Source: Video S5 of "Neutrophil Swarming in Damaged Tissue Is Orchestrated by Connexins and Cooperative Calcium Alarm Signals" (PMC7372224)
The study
The authors wound living, anaesthetised zebrafish larvae, film neutrophils gathering at the damage, and test which signals control their calcium and movement.

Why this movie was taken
It films neutrophils given attractants without the wounds used elsewhere in the study. Neutrophils express the calcium sensor GCamp6F (white, brighter when calcium rises) in Tg(lyz:GCamp6F) larvae. Clips play one after another, with title cards. The first four show the head of 3-day-old larvae after injection into the ear (otic cavity), listed as PBS control, 30 nM LTB4, 30 nM Cxcl8a and 200 µM ATP (a non-hydrolysable form according to the methods). Spinning-disk imaging, a frame every 30 s, starting about 5 min after injection according to the legend (the methods say 15 min). The last clip shows a larva one day after transplantation of human HEK293T cells expressing Cxcl8a-mCherry (red), a maximum projection, a frame every 20 s. Scale bar 25 µm. The printed clock appears to be min:s.

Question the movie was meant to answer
How do neutrophil position, movement and calcium behave after injection of each substance, and around the transplanted cells?

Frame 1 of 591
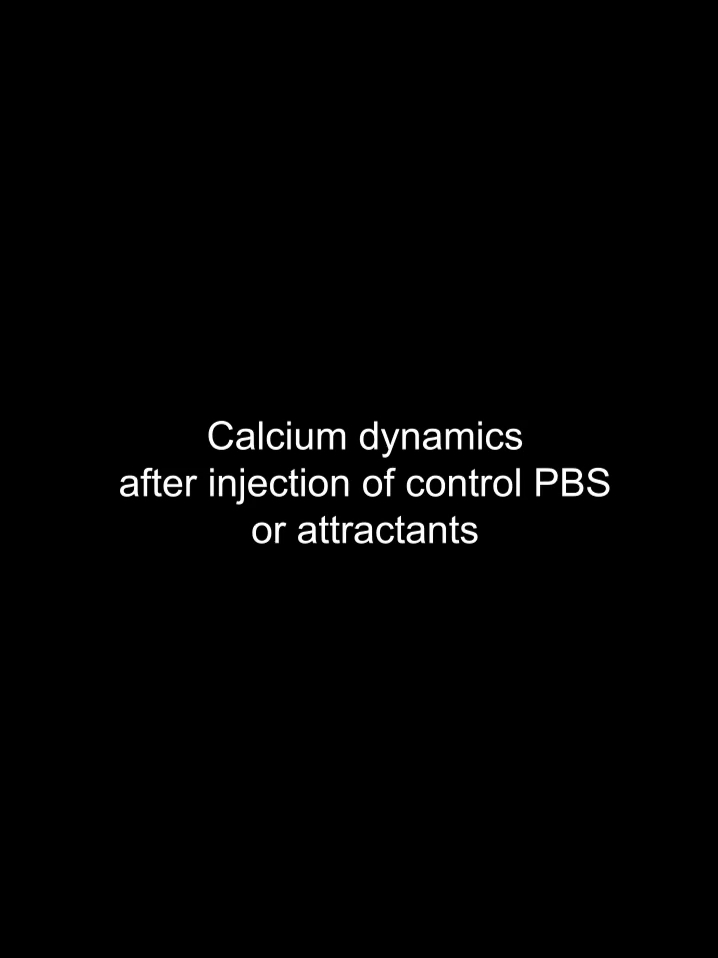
Neutrophils in a 3-day-old zebrafish larva patrol the head tissue and respond within minutes to chemical signs of damage. Here they carry GCamp6F under the lyz promoter, so a brighter cell means higher cytosolic calcium, although cell thickness and depth can also alter brightness. The otic cavity is a closed, fluid-filled epithelial sac that normally holds few neutrophils, which makes it a convenient place to deposit a defined substance and see whether cells come.

The three attractants act through different receptors. From other work, LTB4 acts on the G-protein-coupled receptor BLT1, while zebrafish Cxcl8a activates Cxcr1 but not Cxcr2 when each is tested alone (PMC6856356), with earlier knockdowns suggesting Cxcr2 also matters in the animal. Such receptors polarise actin for crawling and can release stored calcium through phospholipase C. Extracellular ATP, a signal of cell rupture, can open P2X channels that admit calcium directly or act through P2Y receptors; the non-hydrolysable form should persist longer. PBS controls for the needle puncture, itself a small injury. The transplanted HEK293T cells will test a lasting, cell-borne source of Cxcl8a. The comparison can therefore ask whether attraction alone is enough to raise neutrophil calcium, or whether that needs a particular signal.

No cells are visible yet: this frame is only the title card announcing PBS or attractant injection, so the neutrophils' starting state is still unknown.

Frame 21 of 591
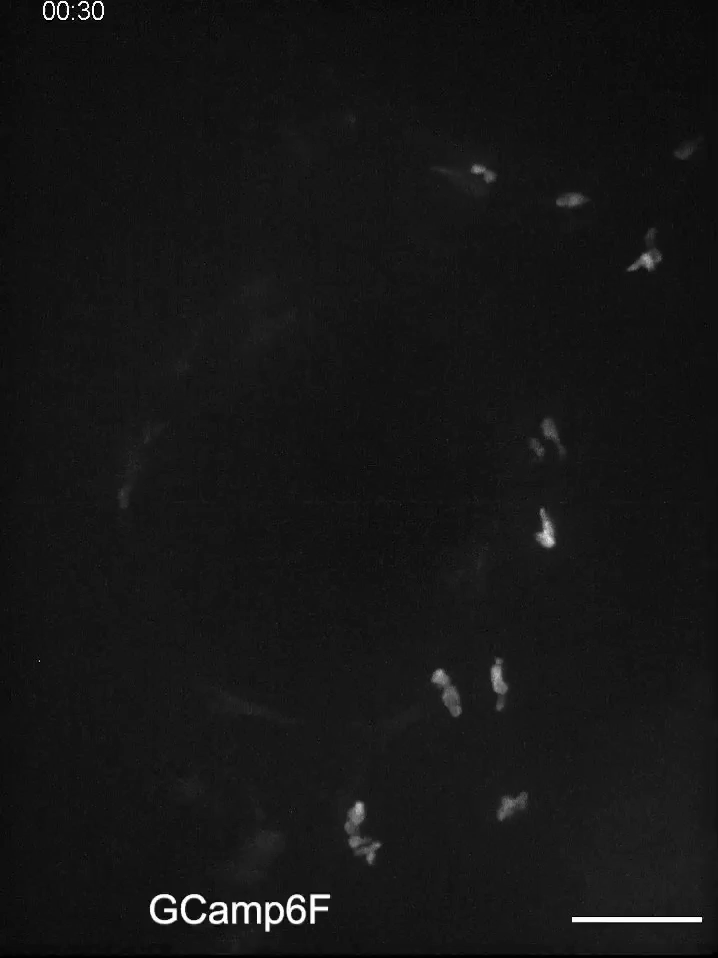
About a dozen neutrophils lie in the tissue around a large dark space, probably the otic cavity, whose edge is suggested by faint curved signal; none is clearly inside it. Going by the listed order this should be the PBS control, so it sets the baseline: what the puncture and fluid alone do minutes after injection.

Several cells are elongated or lobed, some with a narrow extension, shapes expected of neutrophils polarised or probing through tissue, though one time point cannot show whether they are crawling. Their spacing, mostly single cells or small groups, gives no sign of a swarm.

GCamp6F is visible in all of them at modest, uneven levels. One compact cell beside the cavity is brightest, which could be a brief calcium rise, higher sensor expression, or simply a thicker, better-focused cell. Only a change over later frames would identify a calcium event.

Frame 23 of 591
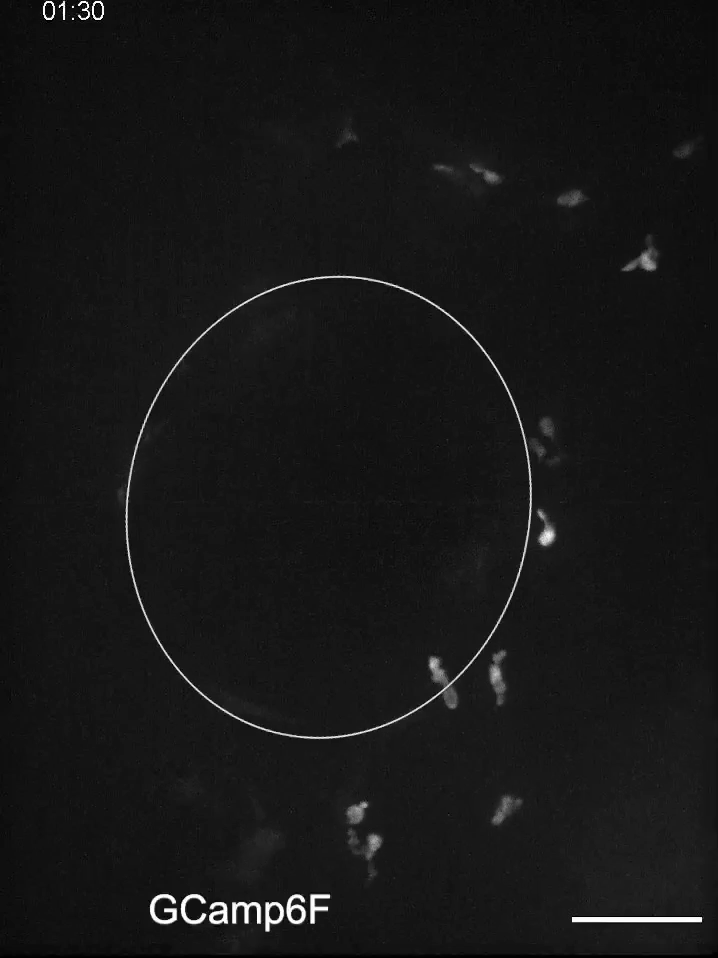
The neutrophils are actively remodelling their shape, but in this minute they do not gather at the ear. The cell at the lower cavity margin pushes its inner end forward by roughly 2-3 µm, and its neighbour bends and extends a new lobe. Below them, a pair or small group changes from a continuous chain into more separate bodies joined by faint segments. This probably reflects actin-driven protrusion with rear contraction, the ordinary motility of tissue neutrophils, while most cell bodies stay nearly in place.

The outline now drawn supports the dark space being the otic cavity. The marginal cell overlaps it, but it was already there at the start and could lie above or below the sac, so this is not evidence of entry.

The brightest cell stays brightest throughout as its body rounds up behind a thin neck. That makes a very brief calcium spike less likely; thickness, sensor level or sustained calcium remain possible. No flash spreads between cells.

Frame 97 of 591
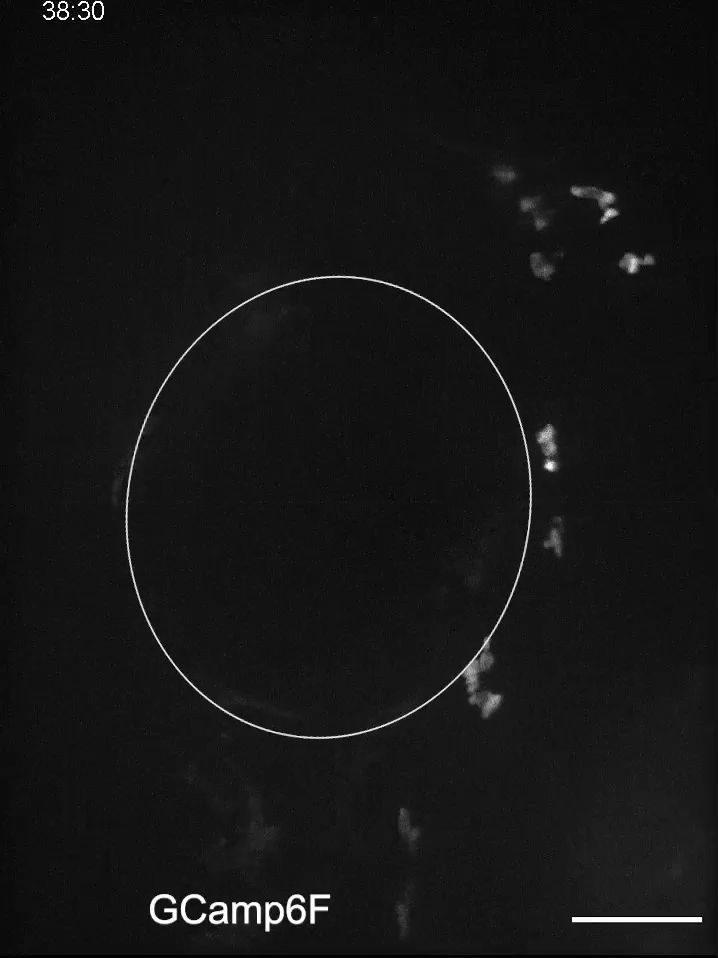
Neutrophils keep crawling for the next 37 minutes without accumulating at the ear, which fits patrolling plus, at most, a weak response to the puncture. Cells above and below the cavity change places, leave view or appear, while only about four or five remain along its margin. One neutrophil crawls down from the tissue above, touches the upper rim at about 14-18 minutes and is gone by 22 minutes, so even a cell that reaches the ear is not kept. A lower-margin cell lies some 7 µm inside the outline by 7:30, then returns to the edge by about 32 minutes beside its neighbour. In projection it could be moving along the sac wall rather than through the fluid. Its return argues against a sustained attractive source within the cavity. The looser group beyond the upper margin stays as separate, changing shapes, not a compact cluster.

GCamp6F brightness shifts among individual cells, often with compact or contracted bodies, so thickness could contribute. These changes are mostly gradual; abrupt brightening of a single cell between successive half-minute images is very rare here. The initially bright marginal cell does not remain a stable bright landmark, and no lasting, shared calcium rise appears.

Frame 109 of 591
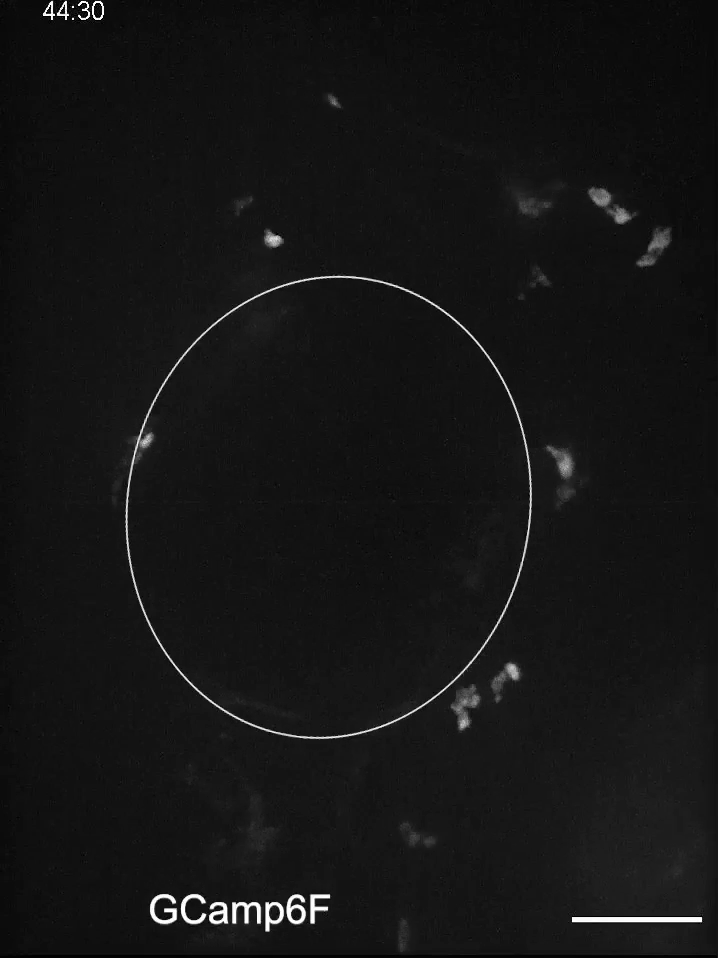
The neutrophils are still crawling independently, and their contacts remain temporary. At the lower margin, touching cells rearrange: one slides along the cavity edge while another sends a curved extension outward and pulls away, leaving a gap of a few micrometres by 42:30. A dimmer cell at the side margin meanwhile moves roughly 8-9 µm in six minutes to meet its brighter neighbour. Contact followed by release fits ordinary patrolling better than a swarm, where clustered cells would be expected to hold and recruit others.

New cells appear on the opposite margin from 41:00 and beyond the upper margin from about 43:00, probably entering the imaged depth. None moves clearly into the cavity, so recruitment there remains weak at most.

GCamp6F changes stay local. A bright lobe at one end of the side cell fades within a minute, either a brief calcium rise or a thick rounded rear. The new upper cell brightens just as quickly, but coming into focus could explain that. Neighbours do not brighten together.

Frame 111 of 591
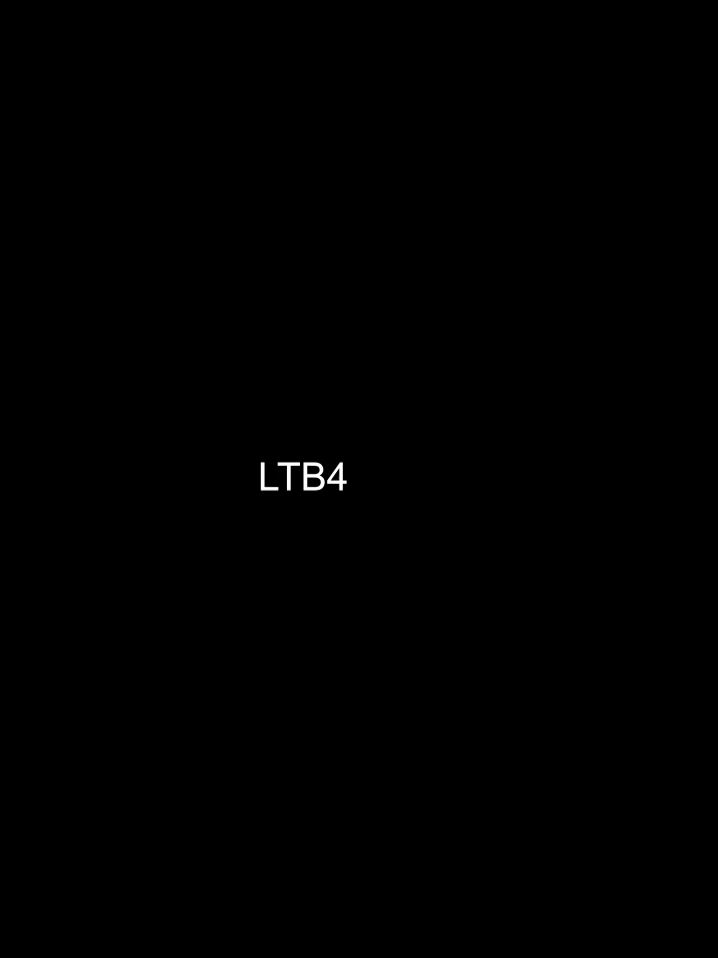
The PBS control ends with the neutrophils still scattered around the ear and none clearly inside it at 44:30, so puncture and fluid alone produced neither lasting recruitment nor a shared calcium rise in this larva. The next card names LTB4, which supports reading the first clip as PBS. No cells are visible here, and the next clip should show a different larva, so starting cell numbers and sensor brightness may differ.

LTB4 is a useful test because of its place in the pathway. In other work, raised calcium helps activate 5-lipoxygenase in neutrophils, which leads to LTB4 production, and the released lipid recruits further neutrophils. Injecting it supplies that output directly. If LTB4 is enough to attract cells, they should move toward or into the cavity more than with PBS. If it also feeds back on calcium, GCamp6F should rise in the arriving cells beyond the local, shape-linked fluctuations seen so far.

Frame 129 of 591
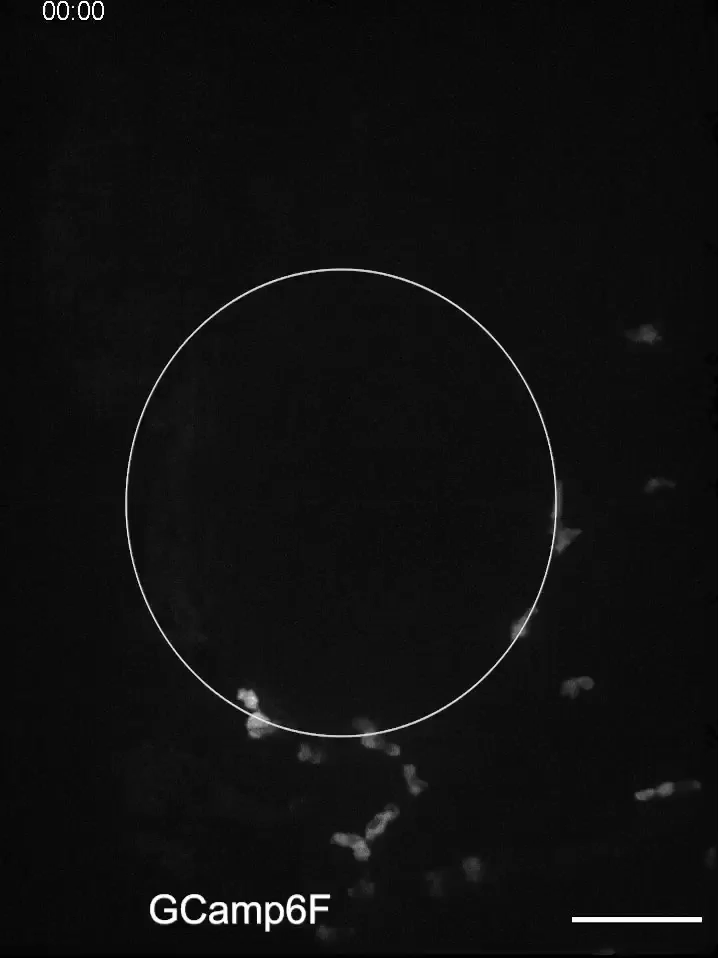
With LTB4 in the ear, neutrophils at the start of this clip lie mainly along one side of the otic cavity, and none has reached its centre. About five or six touch or overlap the margin, and several more form a loose file leading from the tissue below toward it. This could be early recruitment: the clock starts minutes after injection, and LTB4, a small lipid, could have leaked through the sac wall and set up a gradient. It could equally reflect where neutrophils happened to lie in this larva, since no earlier image exists. Only inward movement would separate the two.

A compact cell just inside the lower outline, touching a larger one on the edge, could be entering or lying above the sac.

GCamp6F is modest in most cells and brightest in that touching pair. Rounded, overlapping bodies could explain this, so LTB4 has not produced an obvious shared calcium rise at this moment. An earlier transient would have been missed.

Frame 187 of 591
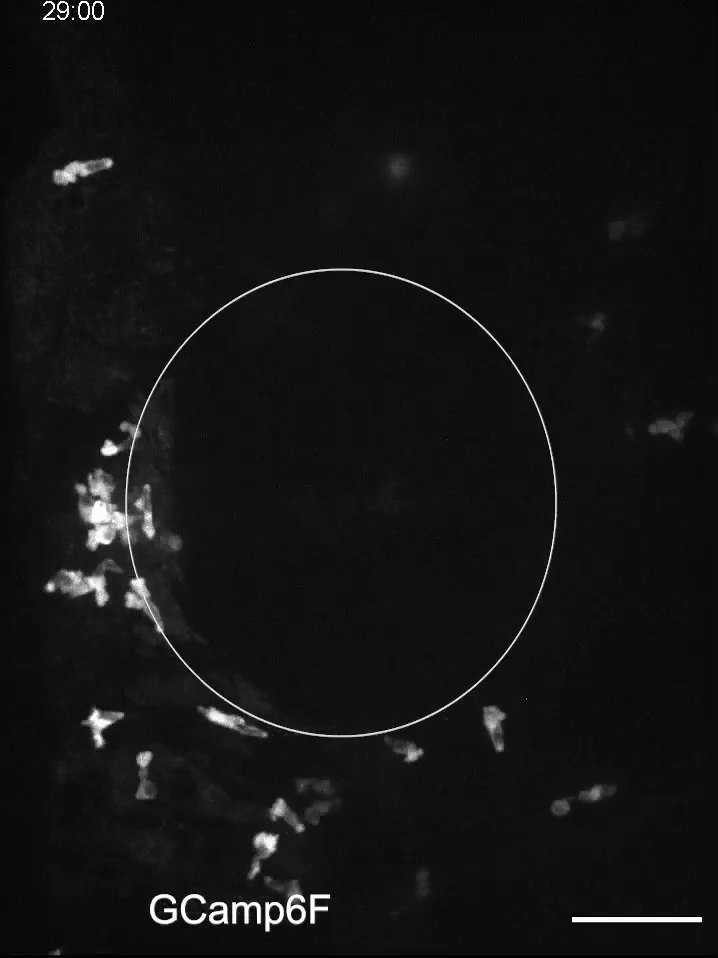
LTB4 is now drawing neutrophils to the ear, and they gather on one side of it rather than spreading through the cavity. From 0 to 10 minutes cells move along the lower margin and around its curve, reach the adjacent side wall by about 12-14 minutes, and from about 16:00 condense into a patch that by 29:00 holds roughly eight to ten cells. The opposite margin mostly empties. This inflow favours early recruitment over chance position, and exceeds the PBS response.

One dim neutrophil shows that the pull can reach cells over the cavity: it appears well inside the outline near the upper wall at 18:00, crawls toward the gathering side and fades out near the patch at about 25 minutes. It may have been on the sac's roof or floor. The one-sidedness may mark the needle track, a leak of LTB4, or an easier tissue route, and late crowding could include relay by the neutrophils' own LTB4.

Calcium now changes in the patch itself. From 15:30, single neutrophils or touching pairs at the wall flare within one half-minute image and often dim in the next (15:30, 18:30-19:00, 22:30), while cells elsewhere keep their brightness. Focus or thickness does not easily explain such abrupt, local changes, so these are probably individual calcium transients in cells that have arrived. They do not spread to the whole group.

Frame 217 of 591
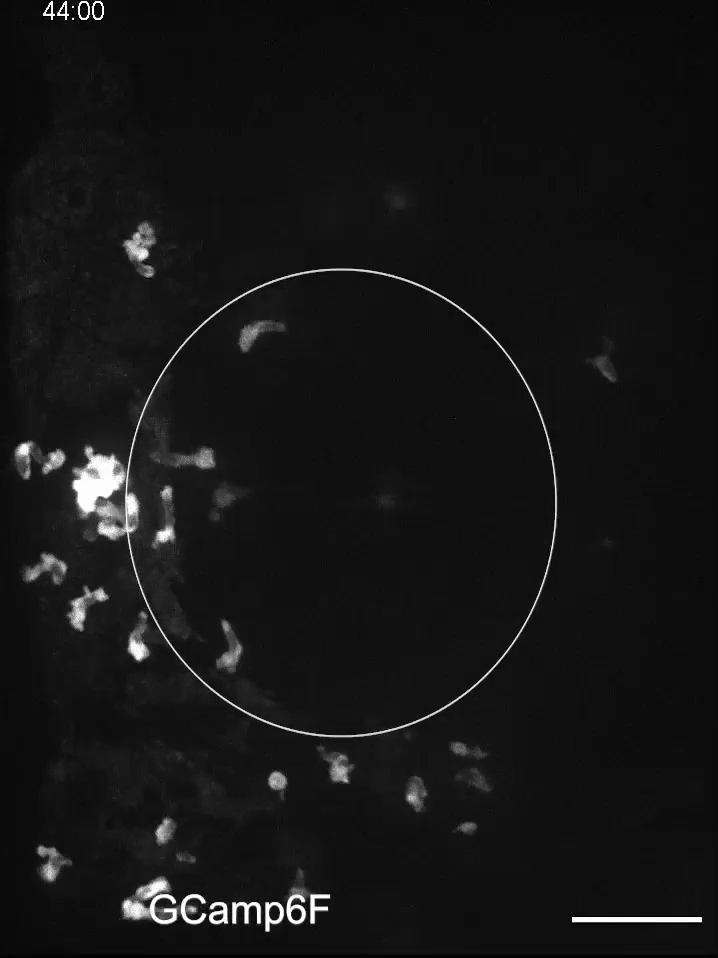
The LTB4 gathering site now shows the strongest calcium events so far. At 30:00 one compact neutrophil or touching pair in the core flares within half a minute from modest brightness to a glare that lights the surrounding tissue; two bodies are bright at 30:30, and the signal eases from 31:00. A larger flare follows at 37:30 and the core then stays bright to 44:00. Neutrophils elsewhere do not brighten with it, so this is a local rise, probably calcium, in one to a few retained cells. Overlap can add signal but would not switch it on so quickly. The cue could be contact between cells, relayed LTB4, or injury and death of a cell at a needle site.

Around this core neighbours come and go, and some neutrophils move past it over the ear. A dim cell comes into view well inside the outline at about 30:00, heads toward the gathering side until about 34 minutes, then turns to the upper wall. Another leaves the crowded wall after about 34:00 and crawls along the inner side as a broad front with a thin tail. A further dim cell appears inside from about 39:30 and moves toward the wall. By 44:00 about five lie inside, the deepest some 20 µm in, although they could be on the sac's roof or floor.

The cells inside stay dimmer and show no flare, so crawling here does not need the high signal of the core. The group grows little, so a self-amplifying swarm is not established.

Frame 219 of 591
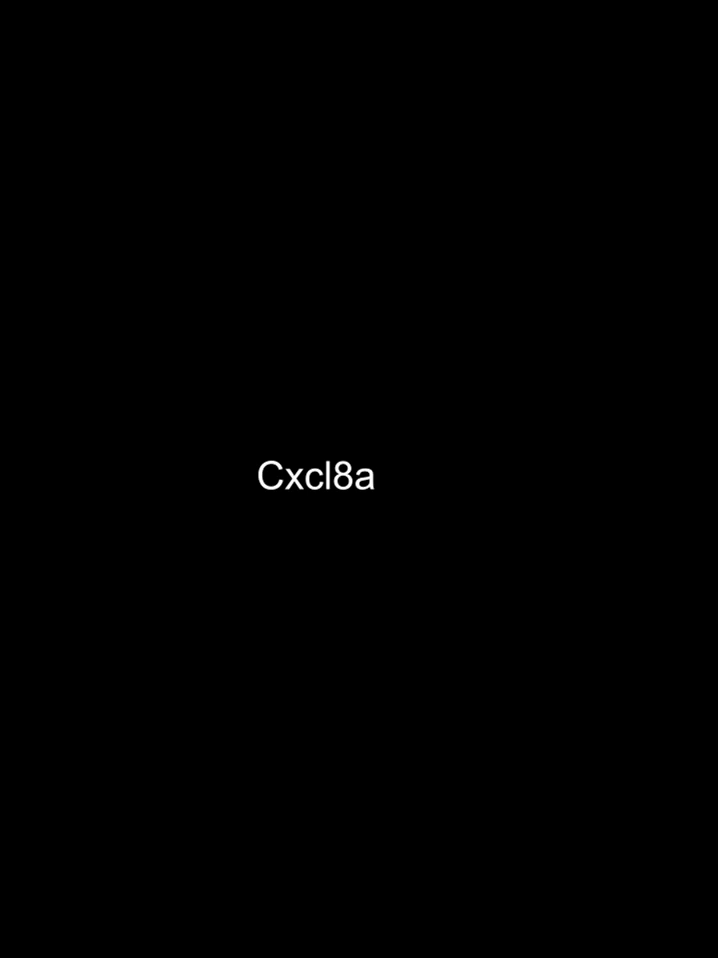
The LTB4 clip ends at 44:30 with neutrophils still held at one side of the ear and about five within its outline, still bending and extending. The core outside the wall remains compact and very bright in GCamp6F, as it has since its flare at 37:30, while the cells inside stay dimmer. In this larva LTB4 therefore gave local recruitment that PBS did not, together with abrupt, repeated calcium-like flares in single or touching cells at the gathering site, but no rise shared by all recruited cells. Overlap still prevents counting how many core cells have high calcium.

The next card names Cxcl8a; no cells are visible on it. In other work, Cxcl8 chemokines bind heparan sulfate on cell surfaces and matrix, so this protein may spread less freely than a small lipid and form a more tissue-bound gradient. Its receptors signal through Gi and can release stored calcium, but Cxcr1 internalises quickly (PMC6856356), so any calcium response could be brief and over before filming. Equal 30 nM doses need not be equally potent. If Cxcl8a gathers cells without flares, clustering alone would not explain those seen with LTB4.

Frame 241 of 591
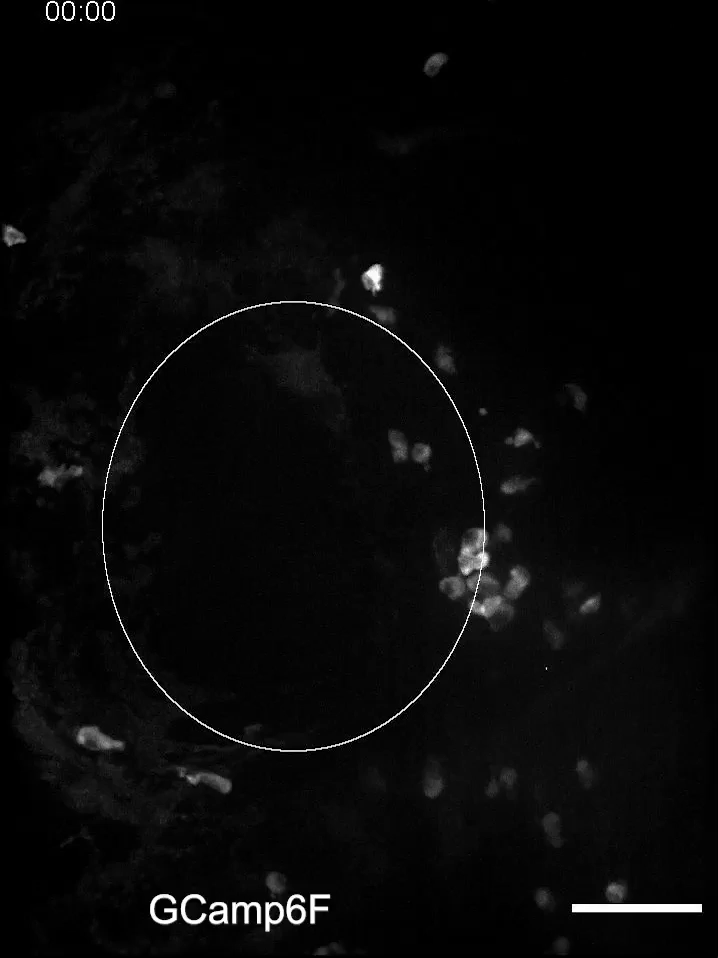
With Cxcl8a in the ear, neutrophils are already grouped at one side of the otic cavity when filming starts: about seven or eight touching cells straddle the margin, and a pair lies 10-14 µm inside the outline. This is more crowding than either earlier clip showed at its start, and probably reflects rapid recruitment in the unfilmed minutes after injection. A pre-existing local group, or cells drawn to the needle track, could look the same, and the inner pair may lie on the sac's roof or floor. More neutrophils are scattered through the tissue on the cluster's side, a nearby supply, while few lie on the opposite side.

GCamp6F is uneven within the cluster. Two touching cells are bright but their neighbours and the inner pair are dimmer, and the brightest cell sits alone beyond the upper margin. Calcium is therefore not obviously tied to clustering or apparent entry, though overlap, thickness and sensor level still confound single-cell brightness.

